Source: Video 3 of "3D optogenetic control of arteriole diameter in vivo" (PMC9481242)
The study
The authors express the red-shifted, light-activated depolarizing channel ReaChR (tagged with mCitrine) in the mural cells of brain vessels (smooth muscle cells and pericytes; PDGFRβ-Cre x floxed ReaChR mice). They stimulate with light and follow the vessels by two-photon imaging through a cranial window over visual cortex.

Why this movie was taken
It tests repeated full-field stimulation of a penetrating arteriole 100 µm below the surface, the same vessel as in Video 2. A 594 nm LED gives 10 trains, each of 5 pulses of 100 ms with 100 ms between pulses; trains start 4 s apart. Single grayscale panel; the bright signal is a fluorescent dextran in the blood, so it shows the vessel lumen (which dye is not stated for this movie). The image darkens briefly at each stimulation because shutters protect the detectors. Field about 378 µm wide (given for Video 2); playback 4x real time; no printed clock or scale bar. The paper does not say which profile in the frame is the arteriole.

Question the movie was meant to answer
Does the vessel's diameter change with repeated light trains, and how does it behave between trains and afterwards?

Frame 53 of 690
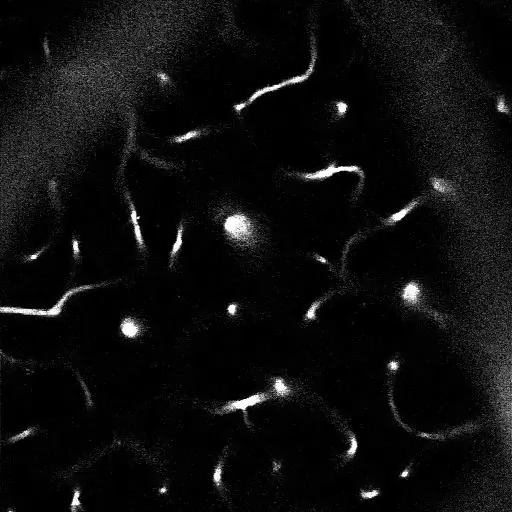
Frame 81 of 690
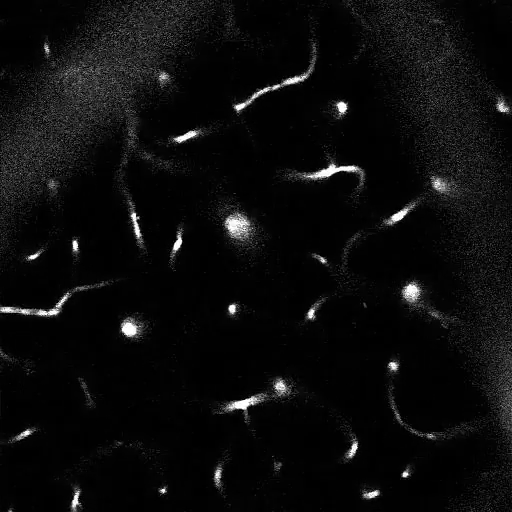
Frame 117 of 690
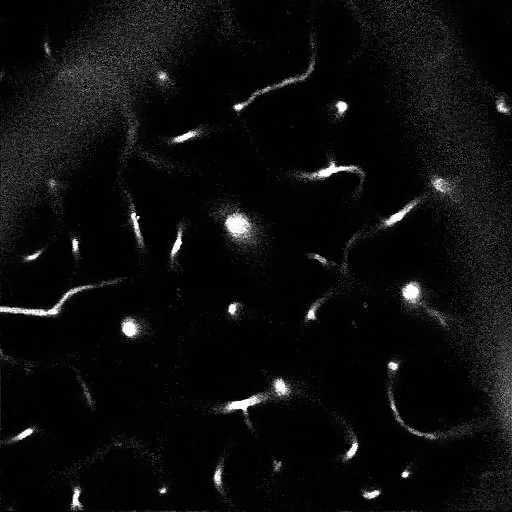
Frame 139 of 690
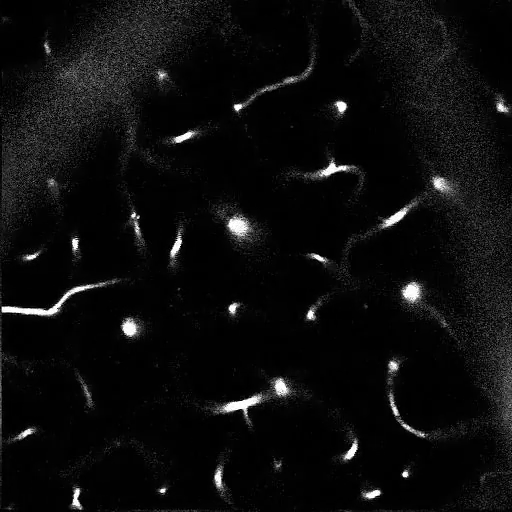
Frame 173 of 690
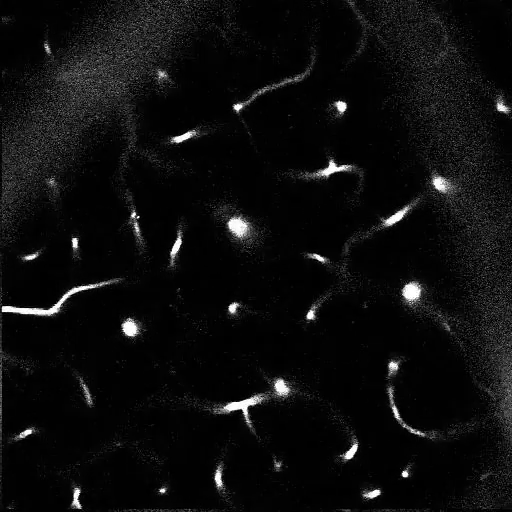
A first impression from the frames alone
The arteriole seems to close from one side, in step with each train. Seen: along the kymograph line, the lumen edge away from the halo moves inward after each train and back out before the next, while the halo-side edge moves much less. In the close-ups the narrowed lumen (frames 139, 211, 393) is centred slightly toward the halo compared with frames 1 and 689. Established: a ring of smooth muscle shortening around a free tube should pull both walls inward, but tethering to tissue, a branch or uneven muscle coverage can make closure eccentric. Inference: either one wall sector moves more, or each contraction shifts a slightly oblique vessel through the focal plane. In the second case, part of every fast diameter change would be displacement. The notes apply depth shift mainly to the slow drift, so this bears directly on the size of the constriction. A single line cannot tell eccentric closure from sideways motion.

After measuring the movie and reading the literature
The arteriole narrows off-centre with each light train
In one brain arteriole, each of ten light trains narrowed the vessel and also shifted the centre of its open channel by about 0.8 micrometre in roughly the same direction, because the upper wall moved in about five times further than the lower wall.

What cannot be tested comes first: only blood dye in one plane is visible, in one penetrating arteriole, so neither muscle, tethers nor axial motion of this vessel alone can be measured.

Light trains make the arteriole constrict, partly reopen, and constrict again. The first reader saw, on a single vertical line, one wall doing most of the moving. The pixels confirm it. The lumen centre moves about 1 px down and 0.5 px right, 0.8 µm, in 10 of 10 trains, against nothing comparable in six pseudo-trains. The upper wall moves in 2.4 px and the lower 0.4 px, upper more than lower in 10 of 10 trains at four thresholds. The exact "away from halo against toward halo" contrast is less secure: 10 of 10 at brighter levels, 6 and 8 of 10 at faint ones. Across the 30°/210° axis there is no asymmetry. Video 2, the same vessel, agrees in direction, though its baseline-to-trough difference is smaller.

Bulk motion is unlikely: three round non-responding lumens shift 0.1 px or less, although some capillary patches move 0.2-0.4 px in differing directions. A small fast depth-like component is real, about one ninth of the slow drift. It probably explains little of the shift, because slow drift changes the two flanks oppositely, trains dim both, and large drift at similar area moves the centre about 0.2 px. Simulated symmetric tubes shift 0.16 px at most. The best control, comparing fast and slow phases at equal area, works for train 1 only.

A check overturned part of my first reading. I had called the sustained narrowing nearly concentric. It has no up/down difference (5 of 10) but its left wall moves more than its right (10 of 10). Fast and slow parts differ in axis; slow drift could contribute.

The likeliest cause, an inference, is a mechanical asymmetry: firmer hold below, sideways bending, or uneven muscle. The fear that the fast diameter change is mostly displacement is not supported: equivalent diameter still falls about 10% per train.

The paper plots this vessel along one line (Fig 2E, H), near the axis where the walls move evenly. It prints one-sided crescents for other penetrating arterioles without comment (Fig 7-figure supplement 1). The nearest other study fixes the vessel centre by registration (PMC7441569). What is new is the wall-by-wall measurement in this one vessel: a modest new case of an expected mechanical behaviour. A wall label and fast volumes would settle the cause.

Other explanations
A) Oblique vessel moving through focus (first reader's second option): about 20% as main cause. FOR: the fast depth-like component is significant in 9/9 trains, strongest early (0.23 falling to 0.06-0.09), and the SE flank dims slightly more than the NW one (×0.84, ×0.91), as that small component predicts. AGAINST: slow drift changes the flanks oppositely (×0.48, ×1.25), while trains dim both; at area 0.71-0.74, drift index 0.33 to 0.98 moves the centre only about 0.2 px. Motion of this vessel alone stays open.
B) Halo or threshold effect with symmetric closure: about 15%. FOR: dependence on level for the lower-right sector. AGAINST: up > down in 10/10 at all levels; simulated symmetric oblique/bent tubes shift at most 0.16 px (simple model without scattering or red cells). The equal-area fast/slow comparison is decisive only for train 1 (dy +0.68 to +0.87 against about −0.1): trains 2 and 3 gave one usable frame each and trains 4-10 none.
C) Bulk in-plane motion: about 3%. Three still round lumens; patches move in differing directions.
D) Shutter dimming or noise: about 2%. Frames excluded; pseudo-trains null.

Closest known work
PMC9481242 (source, opened): prints one-sided difference images of other penetrating arterioles without measuring them. Left as new: wall-by-wall and centre measurement over ten trains in one vessel.
PMC7441569 (opened by keyword; nearest other paper): penetrating arterioles and tissue displacement in awake mice; registers movies so the vessel centre is fixed, which removes the shift measured here; reports radial displacement. It did not observe the negative tissue displacement its model predicted on constriction. No eccentric lumen in passages read.
PMC9941497 (opened by keyword): line scans of penetrating arterioles; excludes records whose two edges are poorly correlated. No eccentricity found.
PMC10351203 (opened by keyword): static asymmetry of pial perivascular spaces; not motion, not penetrating vessels.
PMC6971292 (title and opening only): precapillary sphincters, a different local effect.
Eight searches found no paper tracking eccentric arteriole closure under optogenetic drive.

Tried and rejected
My own earlier claim that the sustained part is nearly concentric: dropped after a check. Bulk in-plane motion: rejected as main cause. Purely concentric closure: worse than shrinkage plus shift in 10/10, with the caveat of fewer parameters. Slow focus drift as the cause: argued against. Symmetric-tube simulation did not reproduce the shift. Equal-area test in trains 4-10: impossible, no fast frames with area above 0.6. Patch registration of elongated capillaries gave slow shifts up to 7 px and was not used for slow drift. Several Video 1 profiles failed or mixed vessels.

